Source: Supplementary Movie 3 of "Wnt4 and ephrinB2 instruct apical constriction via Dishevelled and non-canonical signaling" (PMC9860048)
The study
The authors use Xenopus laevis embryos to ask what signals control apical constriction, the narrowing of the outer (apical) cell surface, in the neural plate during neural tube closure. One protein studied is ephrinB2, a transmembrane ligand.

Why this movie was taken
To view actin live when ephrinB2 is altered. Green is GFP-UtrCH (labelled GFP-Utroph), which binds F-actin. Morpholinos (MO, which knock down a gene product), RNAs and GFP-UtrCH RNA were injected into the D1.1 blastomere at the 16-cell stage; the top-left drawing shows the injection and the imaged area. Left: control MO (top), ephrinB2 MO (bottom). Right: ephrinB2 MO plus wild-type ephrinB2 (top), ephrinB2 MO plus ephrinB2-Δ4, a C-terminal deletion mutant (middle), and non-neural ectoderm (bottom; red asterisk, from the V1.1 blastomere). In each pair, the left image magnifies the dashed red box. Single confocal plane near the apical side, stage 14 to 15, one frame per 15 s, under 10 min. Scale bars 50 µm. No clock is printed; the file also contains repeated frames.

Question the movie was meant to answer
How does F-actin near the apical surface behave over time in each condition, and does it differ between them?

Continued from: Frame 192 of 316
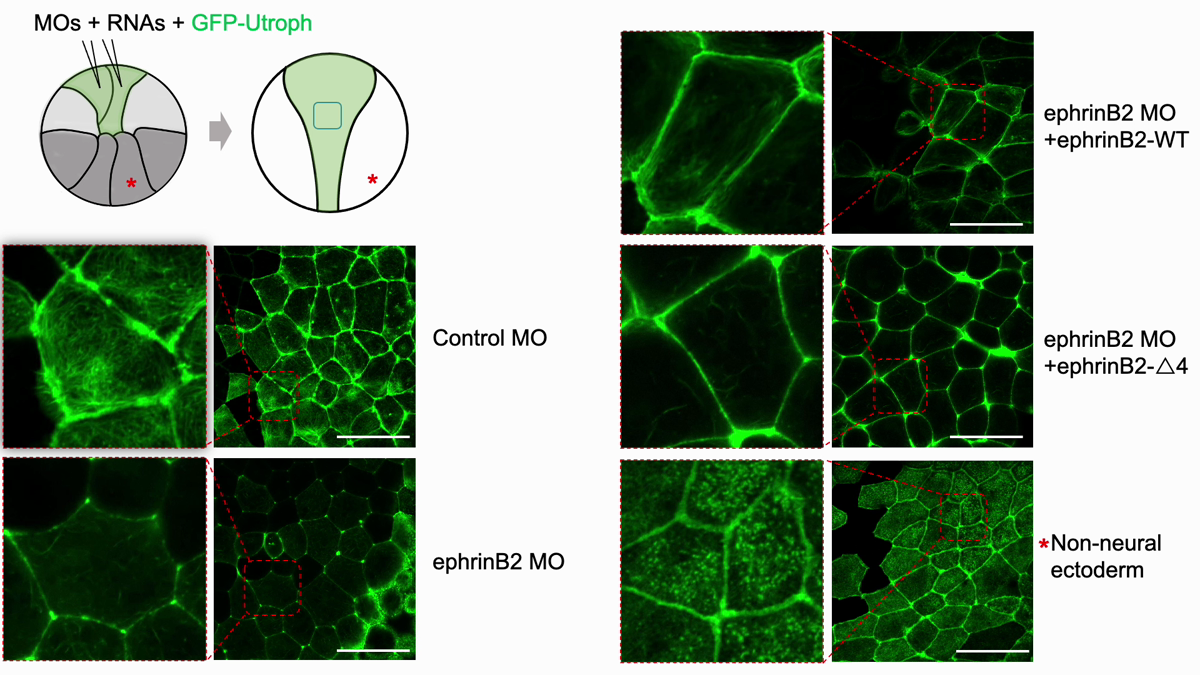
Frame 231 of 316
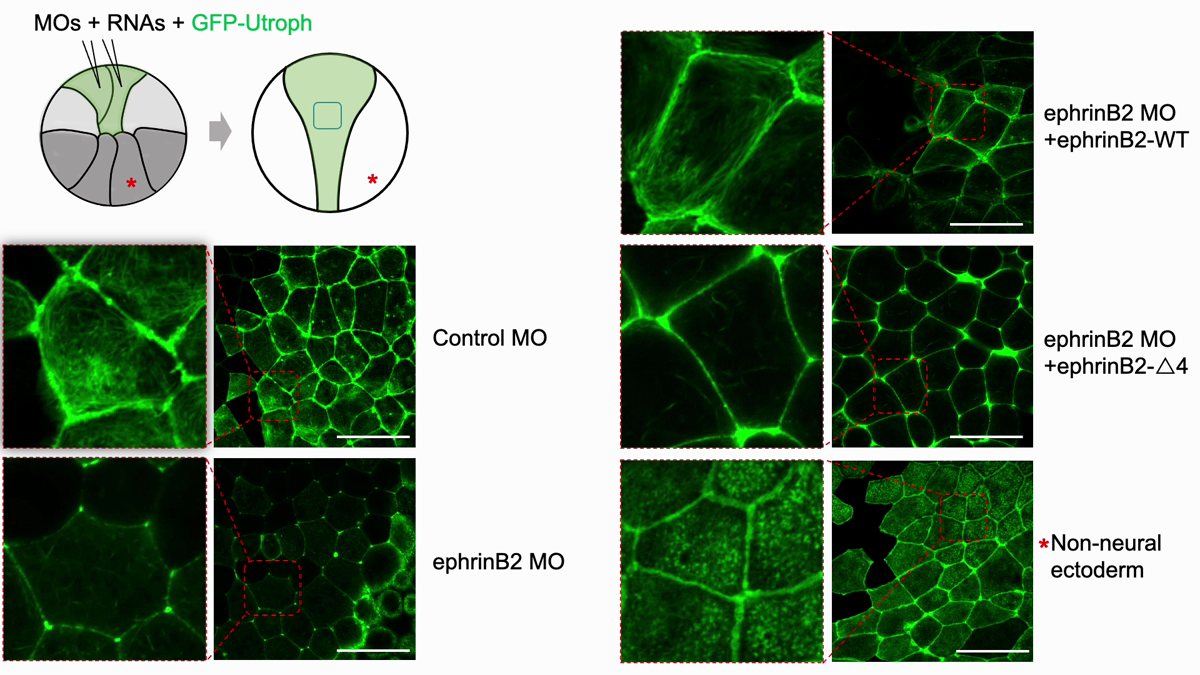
The rescued cell again shows its spanning medial fibres, and its apex does not clearly shrink. They are faint at first, become distinct midway and stay as curved bundles converging toward a vertex, while the junctions barely move. Cell tops over most of the tissue brighten at the same moment, so the plane has probably been returned to the apical cortex a second time, as around frame 85. The tissue itself has changed since then: the rounded pair of neighbours has dwindled to one small ring as it passes out of the plane. This is therefore later in the same recording, and the fibres have persisted through it.

The control mesh keeps a dense patch toward one side and leaves looser fibres elsewhere. This would suit local actomyosin flow, though its vertices hold and myosin is unlabelled. Δ4 cells form and lose a few short, bent filaments inside an unchanged belt, so actin there turns over but builds no spanning network.

EphrinB2-depleted junctions dim between their vertex spots as rounded profiles appear at the tissue edge, again suggesting a drifting plane, and non-neural cells shift as a sheet without constricting. Both clips have restarted, so these two add no second event.

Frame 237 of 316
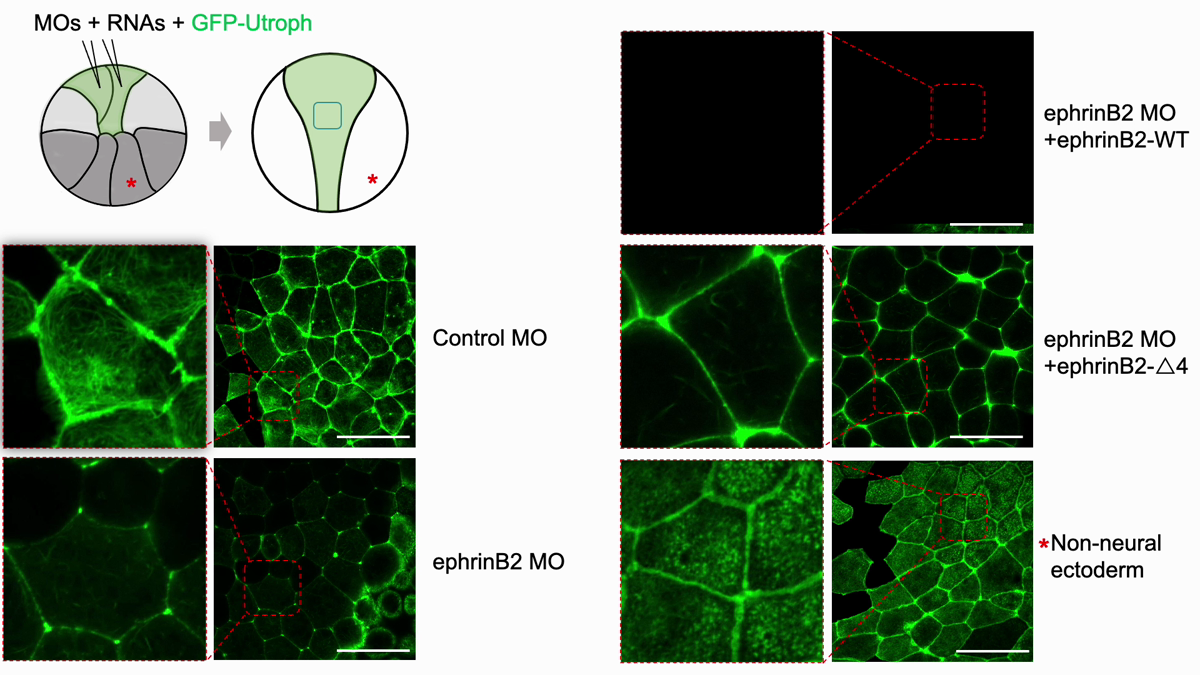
The wild-type rescue cells have been carried out of view, and this says nothing about their actin. Spanning fibres, junctions and rounded neighbours all disappear together, leaving only a thin strip of tissue cut off by a straight edge at one border. Cells losing F-actin, or a curved epithelium sinking below the focal plane, would not leave a boundary that straight. The image was probably displaced by a sample jump or a faulty drift correction near the end of the clip, much as the non-neural panel was at frame 128. The last clear view still showed medial fibres without apical narrowing.

The Δ4 cell changes only in detail: a short medial filament now forms a clearer hook and a few faint strands differ around it, while its vertices stay put. This small turnover again builds no spanning network. Control cells, which advance by a single 15 s image, likewise shift only fine filaments within the same dense patch. The ephrinB2-depleted field also advances by one image, a replayed one, without clear change, and the non-neural view is held.

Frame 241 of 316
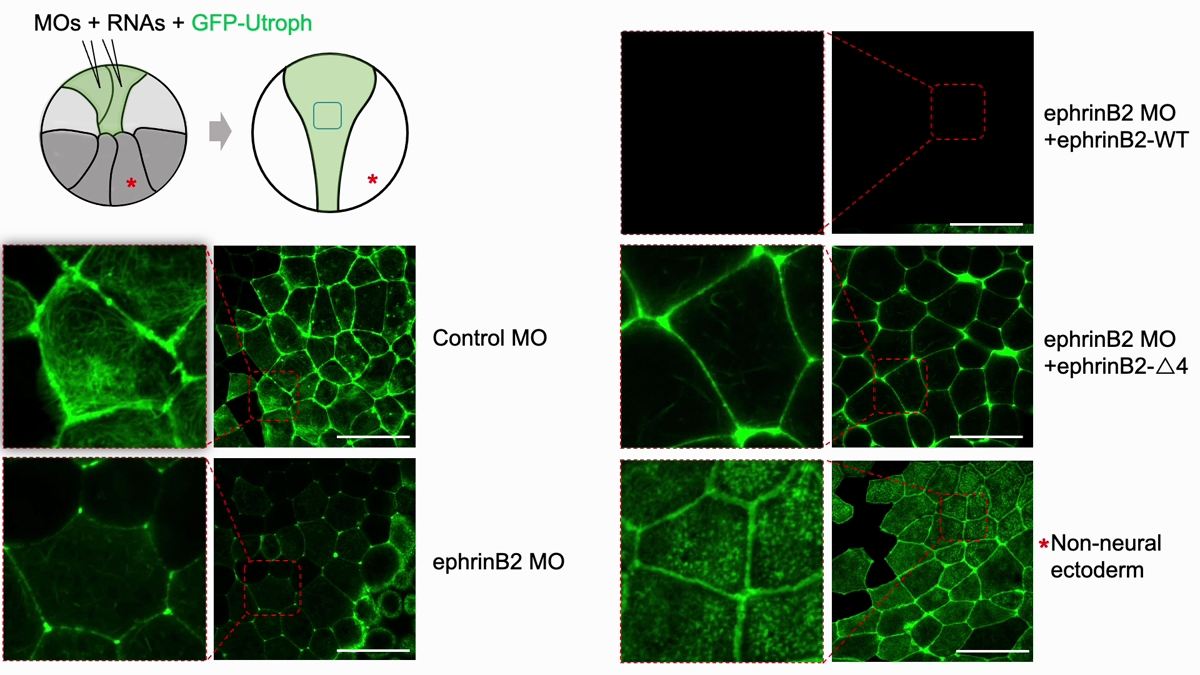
Only the non-neural ectoderm visibly changes here, and only in detail. Its apical puncta re-pattern between the two views while the junctions and vertices of the magnified cells keep almost the same positions, and a small punctum-free spot in one cell stays recognisable. Probable microvilli or similar protrusions are therefore being locally rearranged within a cortex that otherwise holds its layout, again without gathering into fibres or pulling the junctions inward. A slight change in focus could account for part of the difference in the puncta.

Control, ephrinB2-depleted and Δ4 cells keep even their finest actin, including the hooked medial filament of the Δ4 cell, so these clips are probably holding one frame and tell us nothing about actin stability. The wild-type rescue cells remain out of view, leaving only the strip of tissue at the border, so their fibres cannot be assessed.

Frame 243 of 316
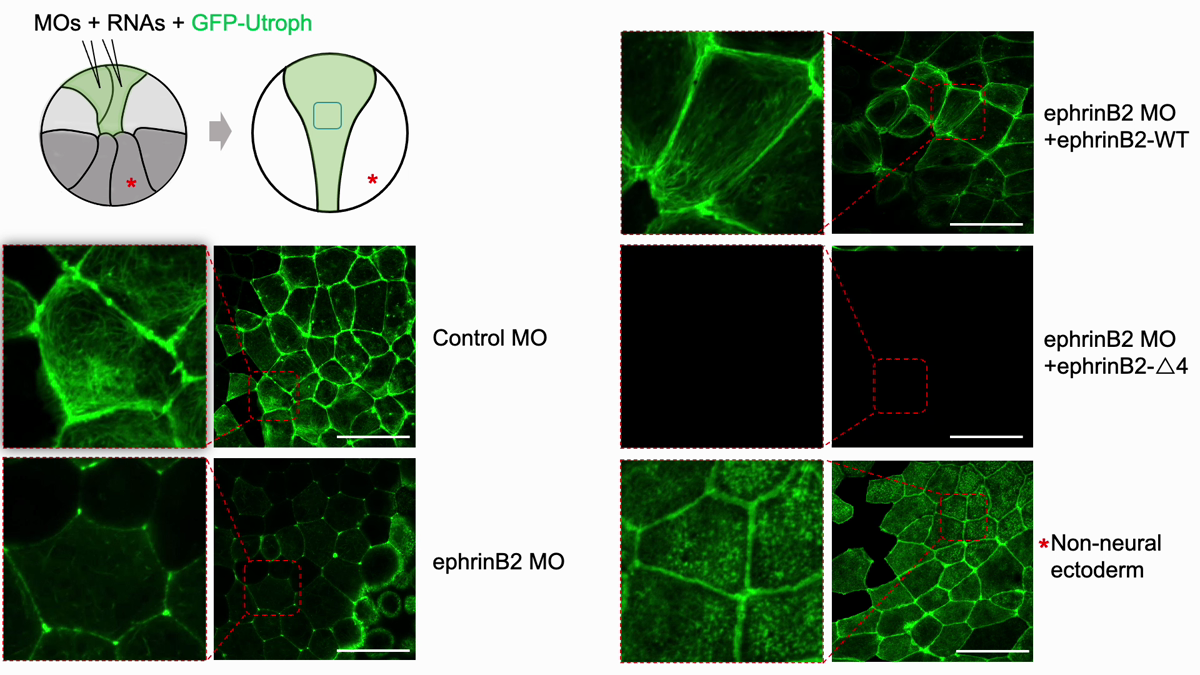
The wild-type rescue cells have not rebuilt their actin. They reappear in one step with junctions, vertices and medial fibres all in place, so their clip has almost certainly restarted. This view gives the clearest recent look at their medial pool: many long, roughly parallel filaments span the apex and fan into a vertex, where shorter, curved ones crowd together. Such an arrangement could carry tension between junctions, though neither force nor myosin is shown, and two frames cannot reveal narrowing.

The Δ4 cells now vanish just as abruptly, leaving only a thin strip with junction fragments along one border. Their belt did not collapse; the image was displaced, probably at the end of that clip. Because the rescue and non-neural clips ended the same way, a sample jump now looks less likely than an alignment or export artefact.

Control and ephrinB2-depleted cells advance by one 15 s image, in which only fine filaments shift, and the non-neural view is held.

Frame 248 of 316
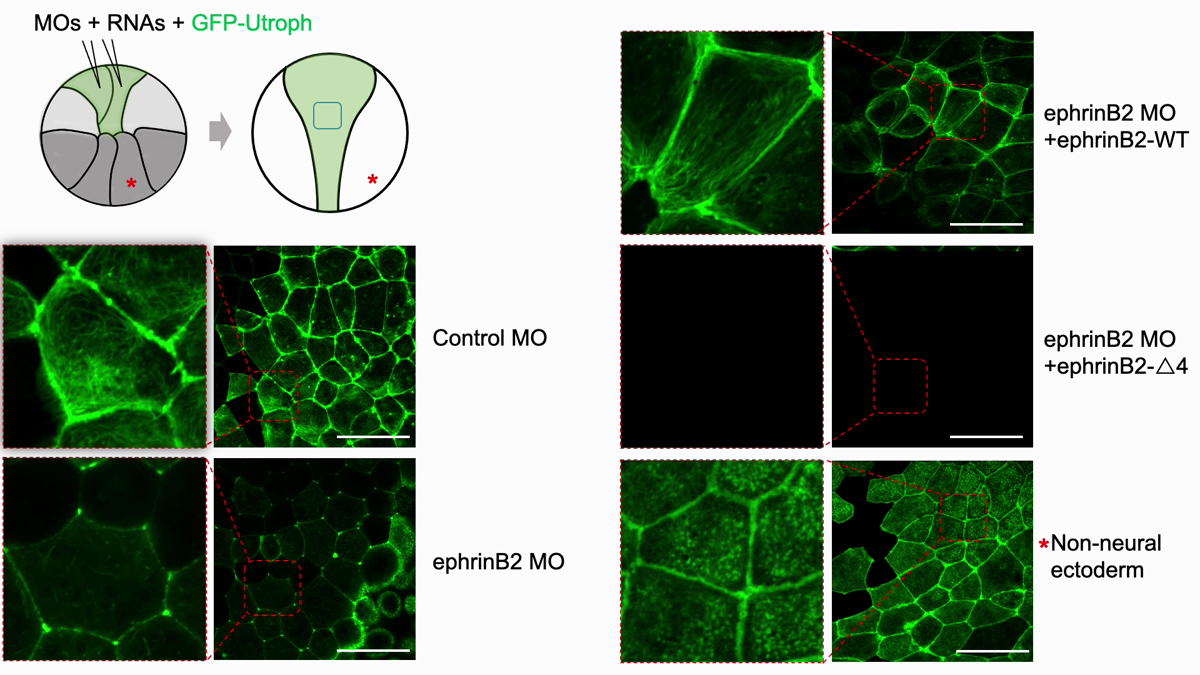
Only the non-neural ectoderm visibly changes, and only in fine detail. Its apical puncta re-pattern in one early step and then hardly change, while the junctions keep their layout apart from a slight shift, and the small punctum-free spot stays in the same cell. With new puncta patterns appearing around a persistent gap, the probable microvilli seem to be rearranged locally rather than the whole cortex flowing. They still form no fibres and do not draw the junctions inward. The later stillness probably reflects a held frame, not protrusions that have stopped turning over.

The wild-type rescue cell keeps its long filaments fanning into one vertex, and the control mesh and the sparse ephrinB2-depleted apex also keep their finest detail, so these clips are probably held too and cannot show whether medial actin is stable. The Δ4 cells remain out of view, so their actin cannot be assessed.

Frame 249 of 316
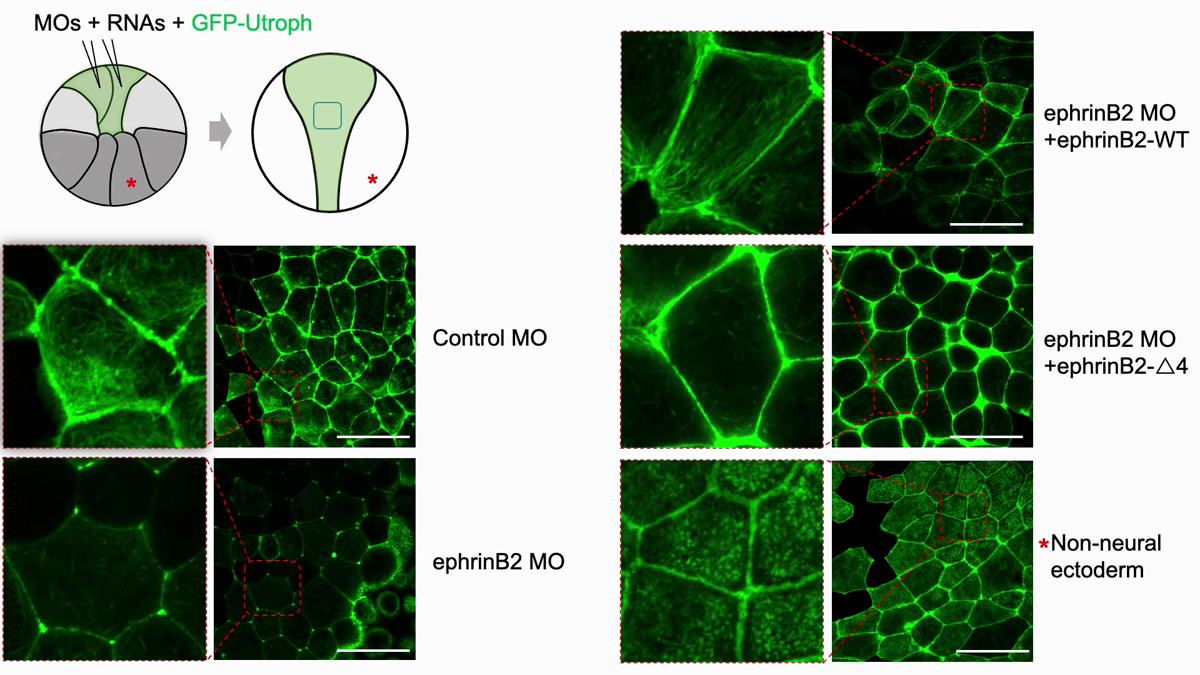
The Δ4 cells have not rebuilt their belt. Junctions, vertices and the few medial filaments all reappear in one step, so this clip has almost certainly restarted, as the wild-type rescue clip did, and the blank view came from its end.

The restart gives a useful side-by-side view. Δ4 cells concentrate F-actin along their junctions and especially at vertices, where it thickens into wedges, while the magnified apex carries only short, scattered filaments. The wild-type rescue cell instead has long fibres fanning into a vertex, although its field is dimmer overall. Too little UtrCH is therefore an unlikely reason for the sparse Δ4 centres. More probably, the ephrinB2 C-terminus helps to build or organise the medial network, though many Δ4 cells have rounded outlines, and a plane slightly below domed apices could exaggerate the deficit.

The other conditions show no clear change, and a restart cannot show constriction.

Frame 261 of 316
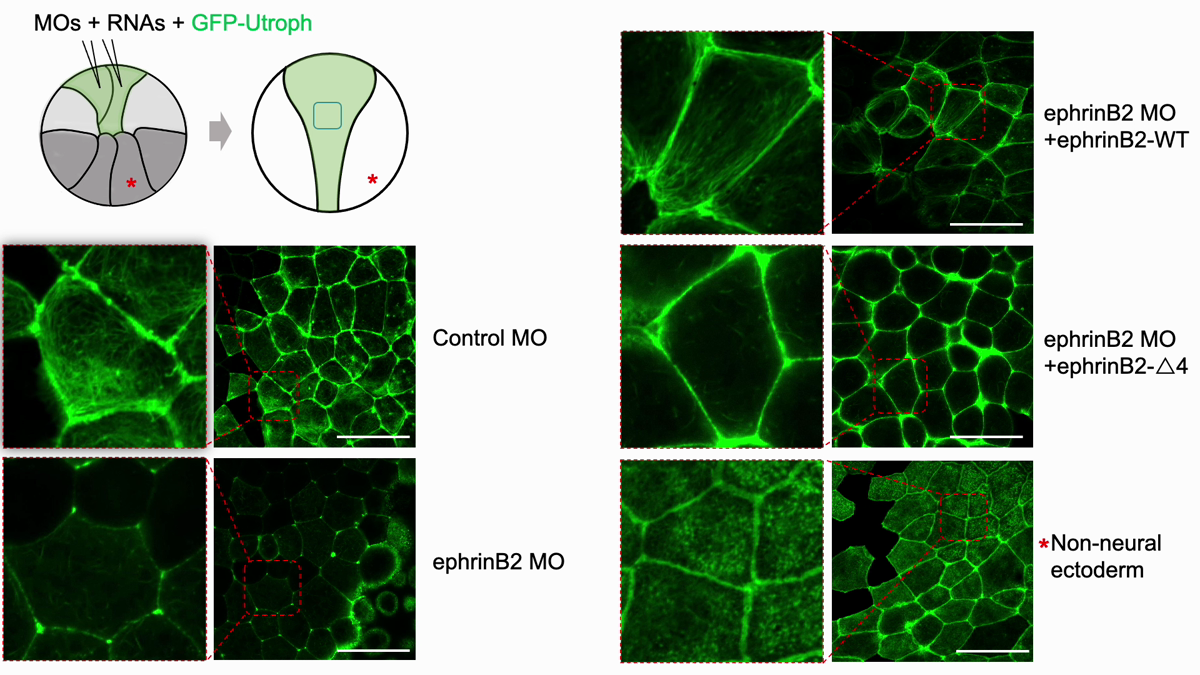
The non-neural ectoderm keeps reorganising its apical surface without constricting. Puncta re-pattern in each magnified cell, and the punctum-free spot no longer stands out, so the probable microvilli seem to have filled that gap locally. The junctions move together by a small amount and keep their layout, which fits tissue drift better than cells pulling on one another.

In the Δ4 cell, a few short, faint filaments change position or curvature while the thick belt and its vertices stay put. These cells can evidently still form and turn over medial actin, but do not join it into a spanning network. Because this clip has restarted, the turnover is probably a replay of the earlier sequence, not added evidence.

The wild-type rescue cell keeps its long fibres fanning into a vertex, the control cell its dense mesh, and the ephrinB2-depleted cell its sparse, broad apex. Their differences are too small to show flow or narrowing.

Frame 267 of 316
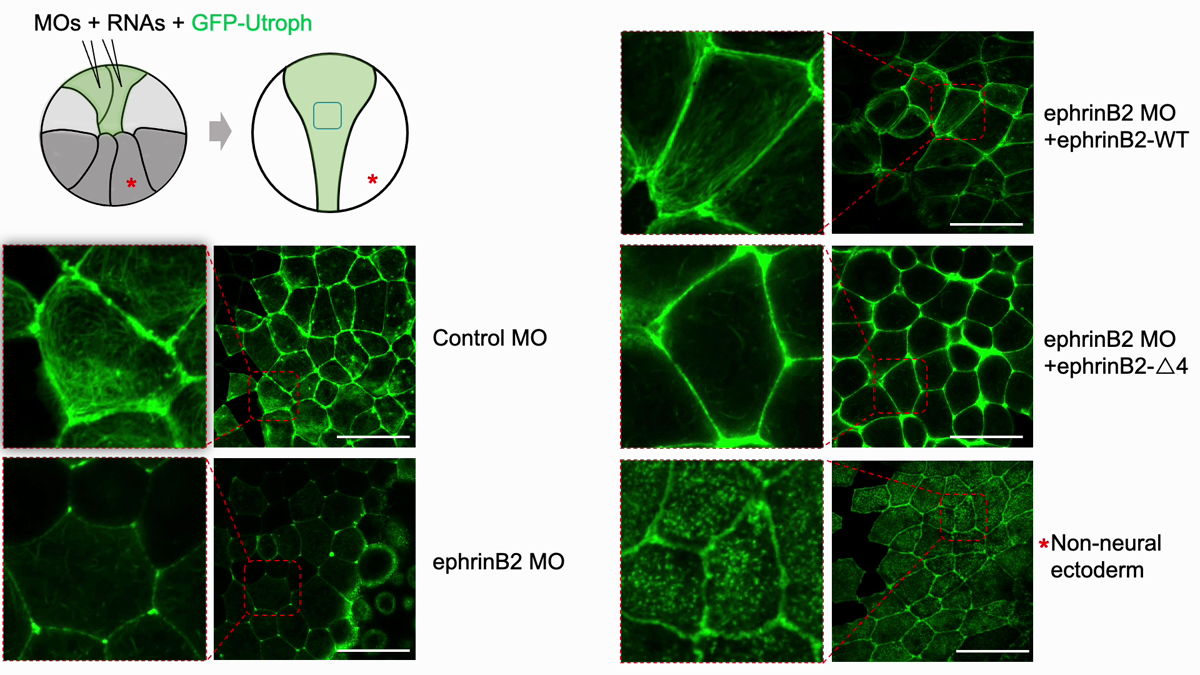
The non-neural ectoderm has not reorganised in one leap. Its cells vanish except for a thin strip at one border, then return with different puncta and junction shapes, so this clip has ended and restarted, exactly as it did between frames 128 and 134.

The jump sets the clip's last clear view beside its first. Early on, cells carry coarse, separate puncta and kinked, uneven junctions; by the end the puncta are finer and more diffuse, and the junctions straighter. Rising junctional tension could straighten them while the probable microvilli remodel, but a plane drifting slightly deeper, from protrusions toward the junctions, could produce much of both. Tissue drift also brings different parts of cells into the magnified area, so the two views cannot measure apical area. Neither shows spanning medial fibres.

Control, ephrinB2-depleted, wild-type rescue and Δ4 cells advance by only one image, about 15 s, and keep their fine actin pattern nearly unchanged; of these, only the control is still showing new material.

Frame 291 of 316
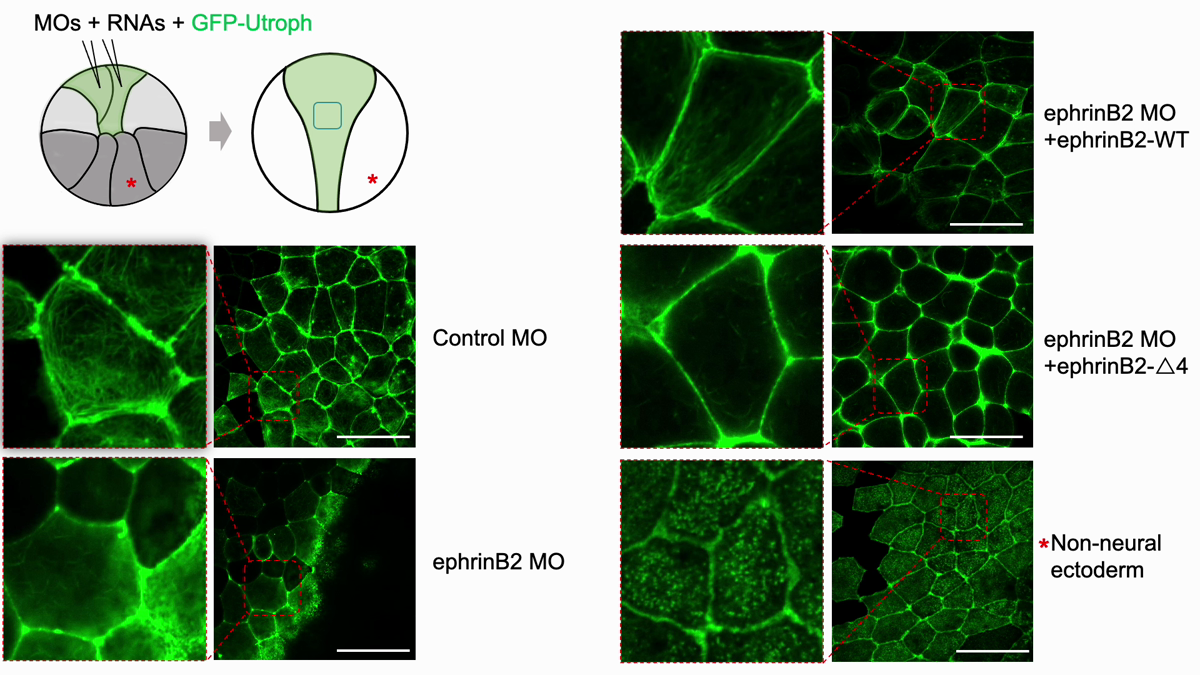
The ephrinB2-depleted cells are sinking or tilting below the focal plane, not gaining actin. The ring-shaped cell at the tissue edge first shrinks gradually, as a dome would when cut nearer its top. The edge then jumps inward, lined with puncta, and the magnified cell brightens with a diffuse haze containing few clear fibres. This is probably a replay of the run-up to frame 146, so it is not a second event. As the plane grazes their apices, junctions that looked thin and beaded become continuous and thick. My earlier reading of weak, beaded junctions was therefore partly a matter of depth; the lack of organised medial fibres holds up better.

The control cell's diffuse basket resolves into curved fibres while its vertices stay put, so the network rearranges without apical narrowing, although focus may contribute. The rescue cell's fibres dim, the Δ4 centre stays sparse, and non-neural puncta re-pattern with little change in junctions.

